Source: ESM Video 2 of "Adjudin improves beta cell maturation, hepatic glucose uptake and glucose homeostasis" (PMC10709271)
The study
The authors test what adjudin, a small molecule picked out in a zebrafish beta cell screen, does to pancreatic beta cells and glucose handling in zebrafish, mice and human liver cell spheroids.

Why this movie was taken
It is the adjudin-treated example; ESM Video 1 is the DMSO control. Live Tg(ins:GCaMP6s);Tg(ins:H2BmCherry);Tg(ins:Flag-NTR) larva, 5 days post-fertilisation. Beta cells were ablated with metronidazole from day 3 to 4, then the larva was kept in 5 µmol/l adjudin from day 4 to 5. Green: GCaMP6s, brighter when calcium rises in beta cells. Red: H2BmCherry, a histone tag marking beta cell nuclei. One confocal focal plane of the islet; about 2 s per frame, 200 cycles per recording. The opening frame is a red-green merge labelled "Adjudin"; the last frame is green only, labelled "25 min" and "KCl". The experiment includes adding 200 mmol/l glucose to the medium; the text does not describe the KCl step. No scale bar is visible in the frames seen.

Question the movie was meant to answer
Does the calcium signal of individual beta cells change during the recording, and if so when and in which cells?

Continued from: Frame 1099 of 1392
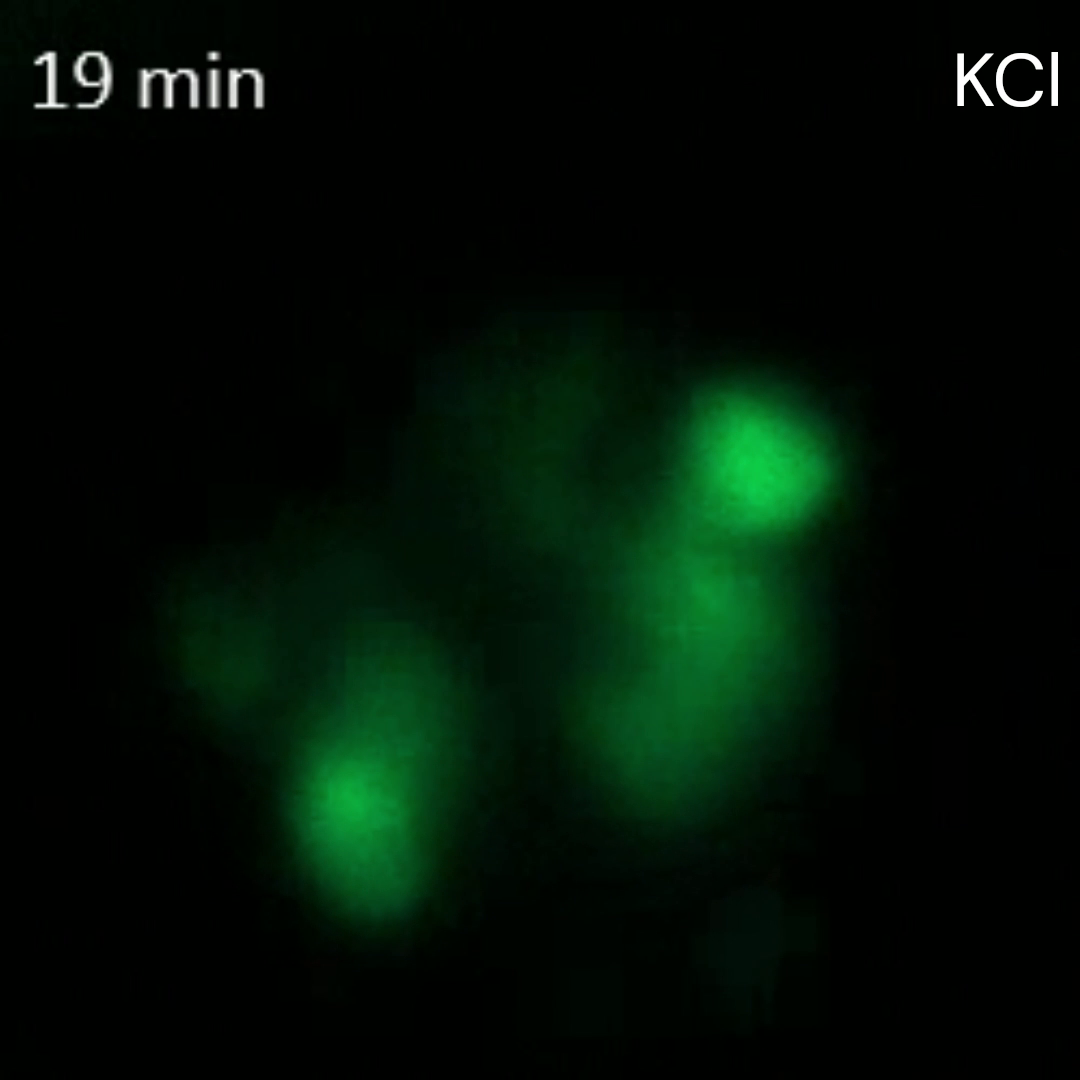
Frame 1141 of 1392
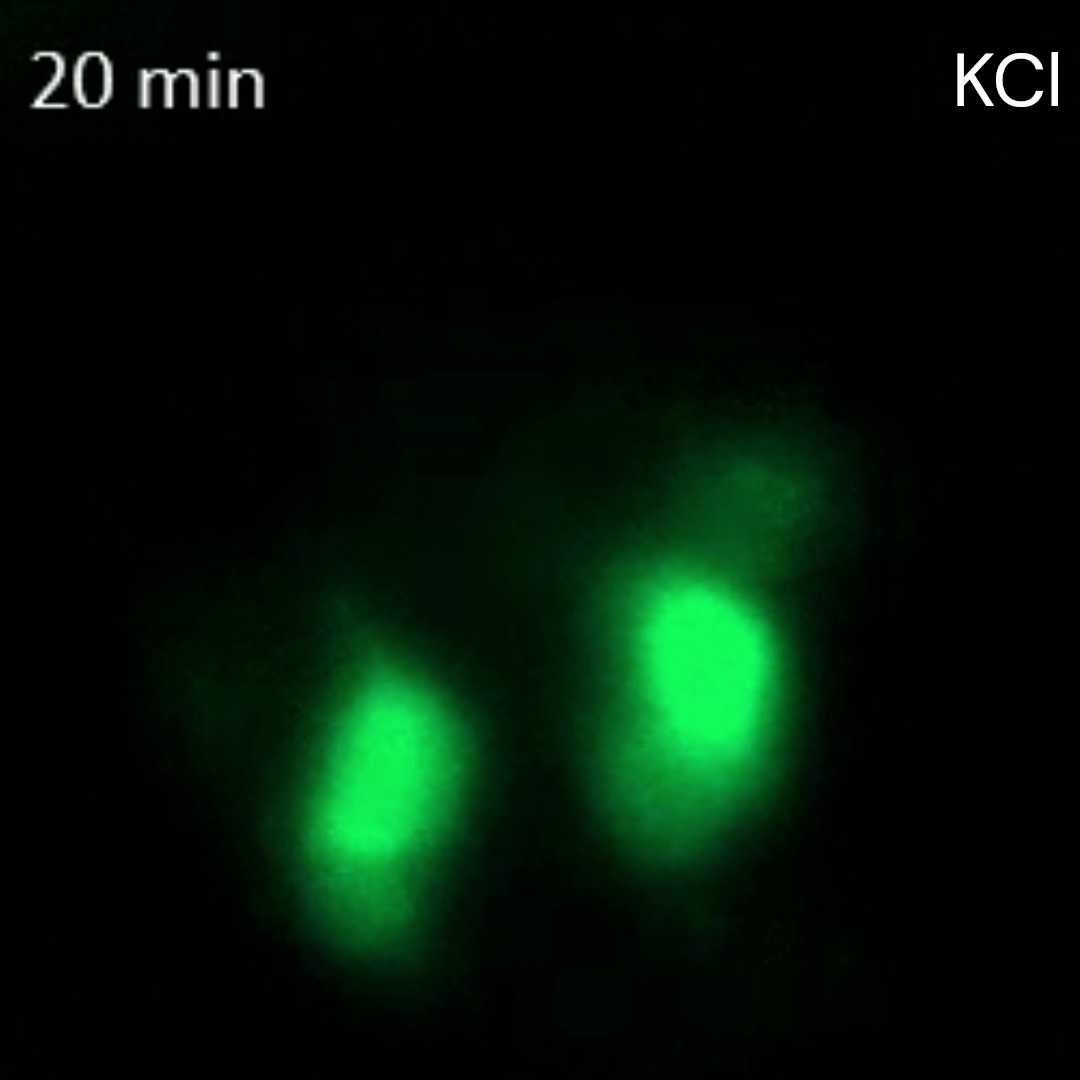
The responder and the pair's larger cell are driven to very high GCaMP6s signal about a minute after KCl, most likely by calcium entering through voltage-gated channels. Both climb together: the responder reaches saturation within about 20 s and then fluctuates, and the larger cell nears it over the same images. The lower neighbour rises less.

The islet also moves in depth, since the upper cell fades by more than half and the pair's faint partner and the central haze lose about half their signal, which KCl should not cause. Depth cannot explain the two bright cells, however. While the upper cell passes through an intermediate brightness, the slice resembles those seen at 3 min, before glucose, and at 17 min. There the responder was a dim bridge, about a fifth as bright as now, and the larger cell was clearly weaker.

At the end, the brightest signal on the pair's side again sits above a dimmer tail, as at 2 and 7 min, so part of it may come from an overlapping cell. Saturation hides the peaks.

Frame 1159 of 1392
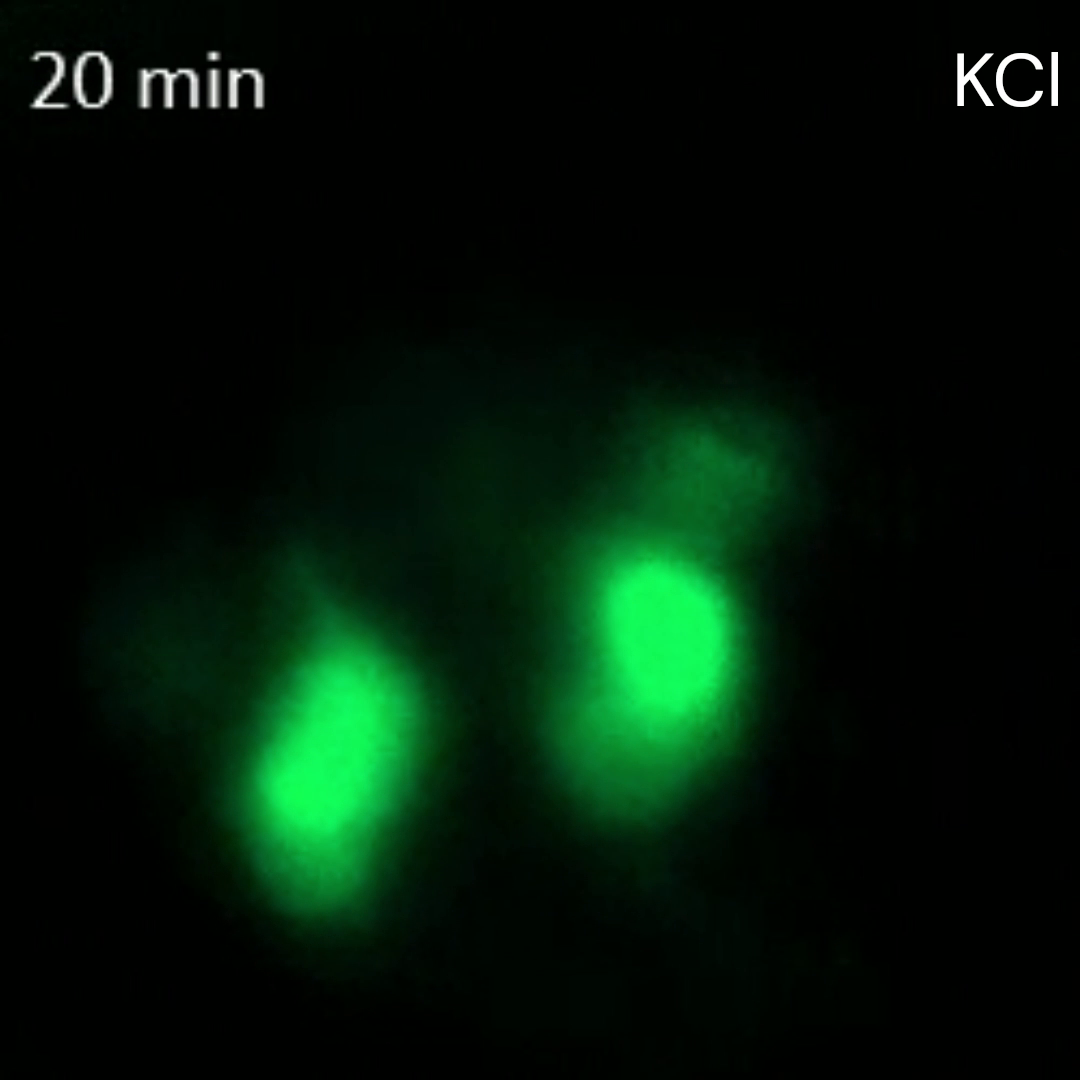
The responder and the pair's larger cell keep very high GCaMP6s for roughly another 20 s, which fits calcium entry sustained by KCl. Potassium holds the membrane depolarised, and any voltage-gated channels that do not inactivate would keep admitting calcium.

The two cells behave differently within this. The responder, which lies between the dim upper cell and its own lower neighbour, loses some of its saturated area and then regains most of it. The upper cell does the reverse, brightening and then dimming, so a small depth change explains the responder's dip better than calcium leaving and returning. The larger cell instead strengthens in every image and becomes saturated over much of its body, regardless of which way the plane moves. That steady climb supports calcium still accumulating there.

A thin process is visible rising from the top of the larger cell, and the pair's faint partner becomes a little clearer beside it. Saturation conceals how far either main signal has risen.

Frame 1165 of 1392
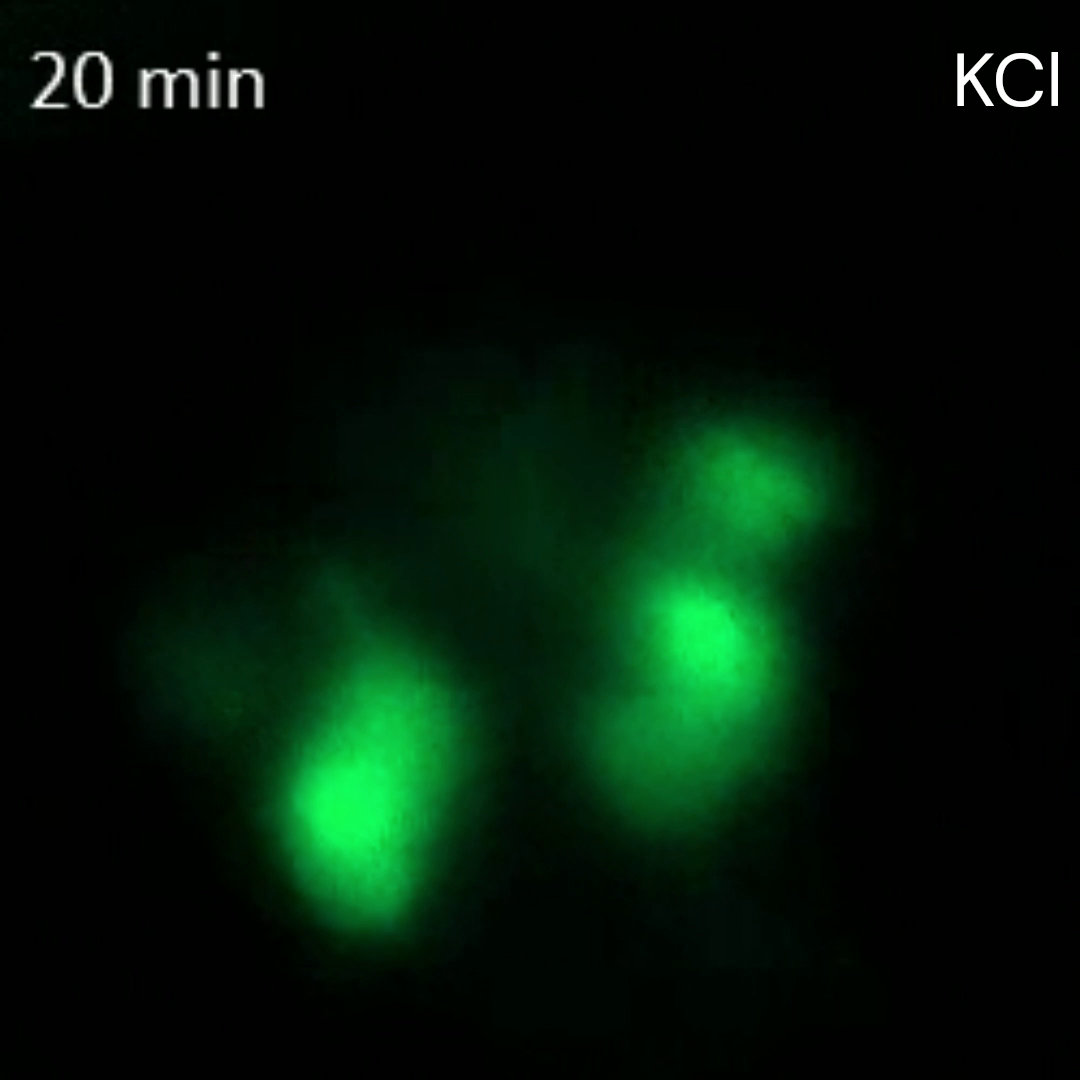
The islet slides again and probably tilts or shifts in depth. The mixed GCaMP6s changes over this single image step, about 7 s, are therefore better explained by a new slice through the cells than by calcium leaving some and entering others. All visible cells move the same way. The responder loses much of its saturated area while the upper cell just above it brightens, and on the other side of the islet the saturated zone of the pair's larger cell moves from its upper to its lower part.

KCl should depolarise all these cells, so opposite changes in adjacent cells at the same moment are hard to attribute to it. Channel inactivation and pumping could lower calcium in the responder while potassium reaches the upper cell later, but the shared movement makes that less likely.

Even in this slice, with the upper cell clearly in view, the responder and the larger cell are far brighter than in similar slices before KCl. Sustained calcium entry in both therefore remains well supported.

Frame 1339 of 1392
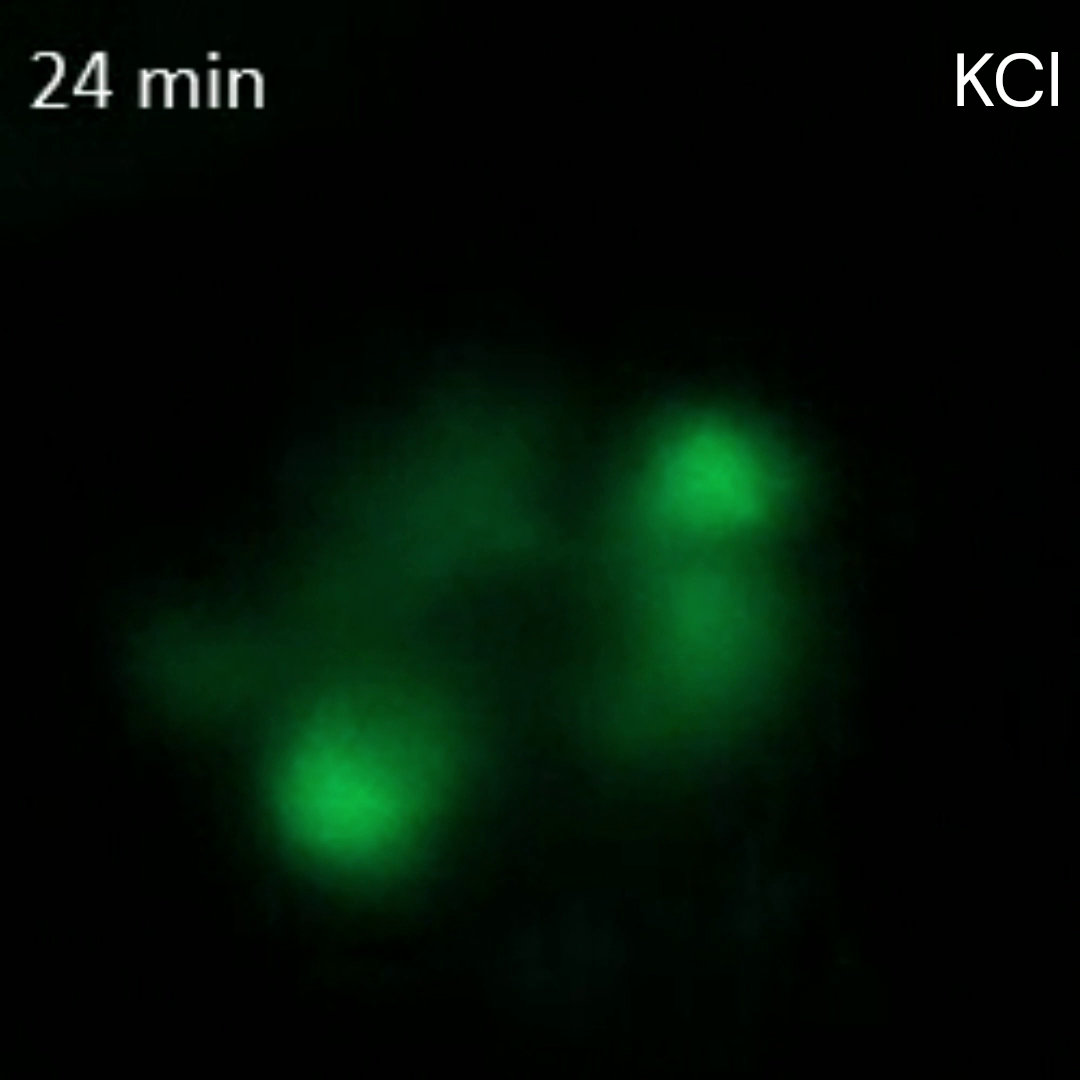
The KCl response holds for about three minutes from its first saturation and then subsides. The responder regains its full saturated area at 21 min, confirming that its preceding loss was brief, and the pair's larger cell stays saturated alongside it while its saturated area slowly shrinks.

At 22 min the responder drops by about a third in one image while the upper cell above it brightens and the central haze becomes slightly stronger, so a new slice through the islet explains much of that step. The larger cell drops less.

Afterwards the plane is steadier: the upper cell keeps almost the same signal for over a minute, yet the responder fades by a further third or more and the larger cell by about a quarter. Bleaching would have dimmed the upper cell too, so falling calcium is likely, through channel inactivation and pumping under lasting depolarisation, although slow drift could contribute. The haze beside the upper cell, near the silent H2BmCherry-positive nucleus, holds and then creeps up while the other two fall. It may be that cell admitting calcium late, or a cell coming slowly into focus.

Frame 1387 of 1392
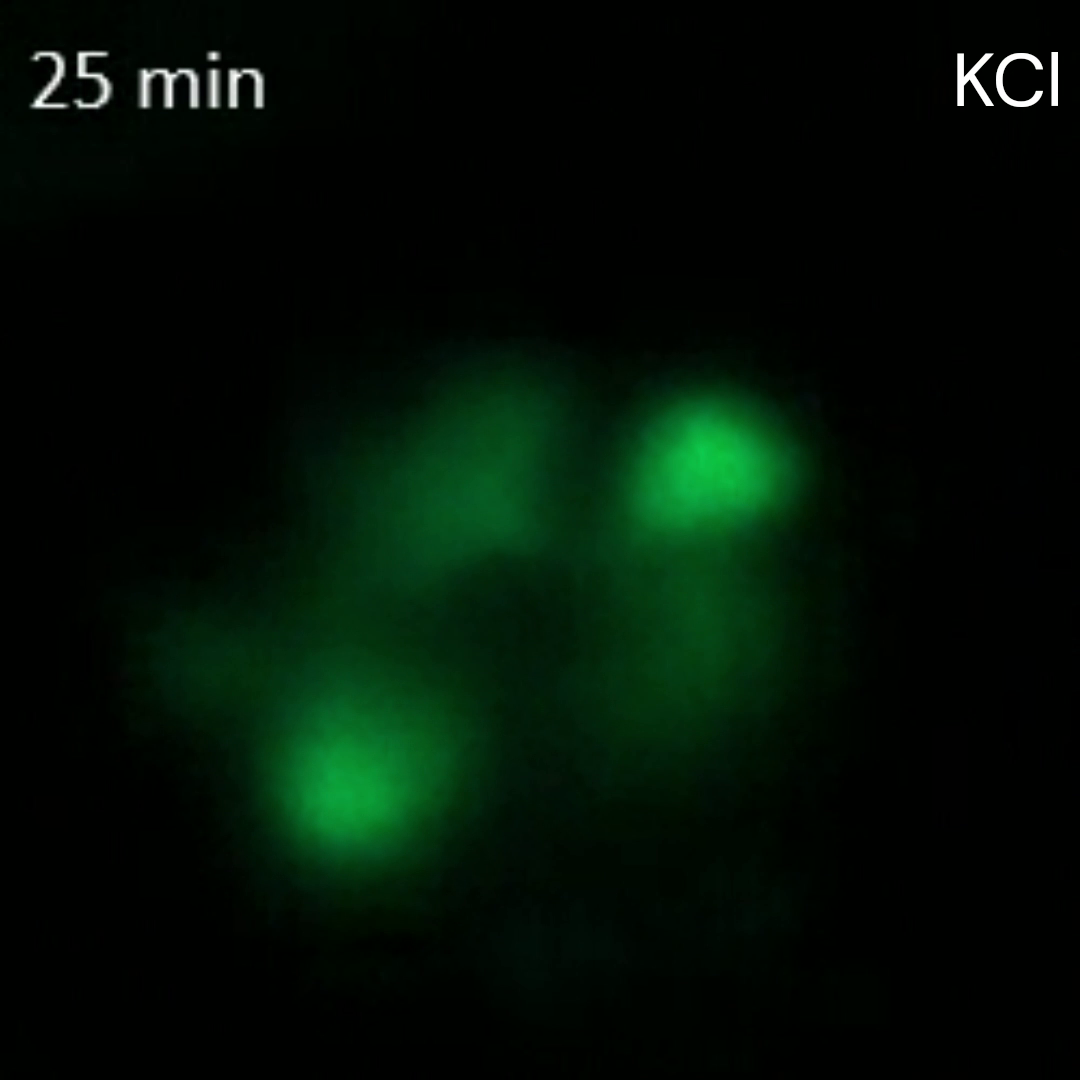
The responder's KCl signal keeps draining away over the last minute, while the haze near the silent H2BmCherry-positive cell brightens by about half and gains a firmer edge. The upper cell, the originally strong one, gains only about a tenth, and the rounded larger cell across the islet loses slightly. The responder, below the upper cell, falls by about a third to a dim remnant, close to its brightness in such slices before KCl. Its smooth decline, with a bright stable cell beside it, fits calcium clearance better than bleaching, although the islet also drifts slowly.

The growing haze is probably a real cell. It lies close to where the silent nucleus was in the opening merge and is now several times brighter than that site was before glucose with the upper cell similarly bright. Late calcium entry as potassium reaches it, or slow movement into focus, could each explain this, and the pair's faint partner dimming at the same time keeps drift in play.

The movie therefore ends with a well-supported calcium rise in the responder and the pair's larger cell after KCl, a likely rise in the responder after glucose, and a possible late one in the silent cell.

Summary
Beta cells turn glucose into insulin release through metabolism, ATP, K-ATP channel closure, depolarisation and calcium entry. KCl depolarises them directly. This adjudin-treated islet, sampled one day after ablation ended, shows only a few beta cells with unequal GCaMP6s, and it shifts repeatedly in depth, so the plane samples different cells. Before glucose the pair's larger cell brightens near 2 min and again just before 7 min. After glucose (label at 7 min), the responder, just below the originally strong cell, rises to saturation in about 20 s at 8 min. It brightens moderately at 10 min in a steady plane, is saturated again at 12 min, and is dim in a similar slice at 16 min. The originally strong cell stays nearly constant whenever the plane is steady. After KCl (18 min), the responder and the larger cell climb together, saturate within about a minute and a half, hold until 22 min and then fade.

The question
Yes, for some cells. Comparing only slices in which the originally strong cell looks equally bright, the responder is about four times its pre-glucose level at 8 min, back to that level at 16 to 17 min, and more than four times it after KCl (about 19 to 22 min). The larger cell also exceeds its matched earlier levels after KCl. Calcium rises there are well supported. That glucose caused the responder's episodes is only likely: it acted alone, intermittently and soon after the label, so spontaneous firing remains possible. The originally strong cell shows no response that can be separated from depth shifts. Saturation hides the peaks. In the DMSO larva (ESM Video 1) no clear rise follows glucose, and the KCl rise comes more slowly, saturating about four and a half minutes after its label and lasting to the end. One larva of each kind, with different movement and brightness, cannot show that adjudin caused the difference.

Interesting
1. The silent H2BmCherry-positive cell may gain calcium late. A GCaMP6s signal near its expected position appears at 14 min while neighbours are steady, returns before KCl, and is strongest at 25 min, several times its pre-glucose level. It could have working channels but poor glucose sensing; in dissected islets from older zebrafish some beta cells respond only to KCl (PMC5610262). Low to moderate confidence, because drift continues; record both markers in fast z-stacks.

2. H2BmCherry and GCaMP6s do not match: in the opening merge a nucleus as bright as any had almost no GCaMP6s and another only a modest rim, while the strong cell was bright in both. As histone-bound mCherry is long-lived, this might separate survivors from new cells, though calcium level or focus could explain it. The mismatch is clear, its meaning a guess; lineage-trace cells labelled before ablation.

3. The responder fires without its neighbours in glucose, yet rises together with the larger cell in KCl. Beta cells of intact larvae are prominently coupled by day 4 (PMC9007585), so a sparse, regenerating islet may be poorly coupled. Moderate confidence that it acted alone, low that lost contacts are the reason; image the whole islet with a calcium-independent reference, and test gap-junction blockers in intact islets.

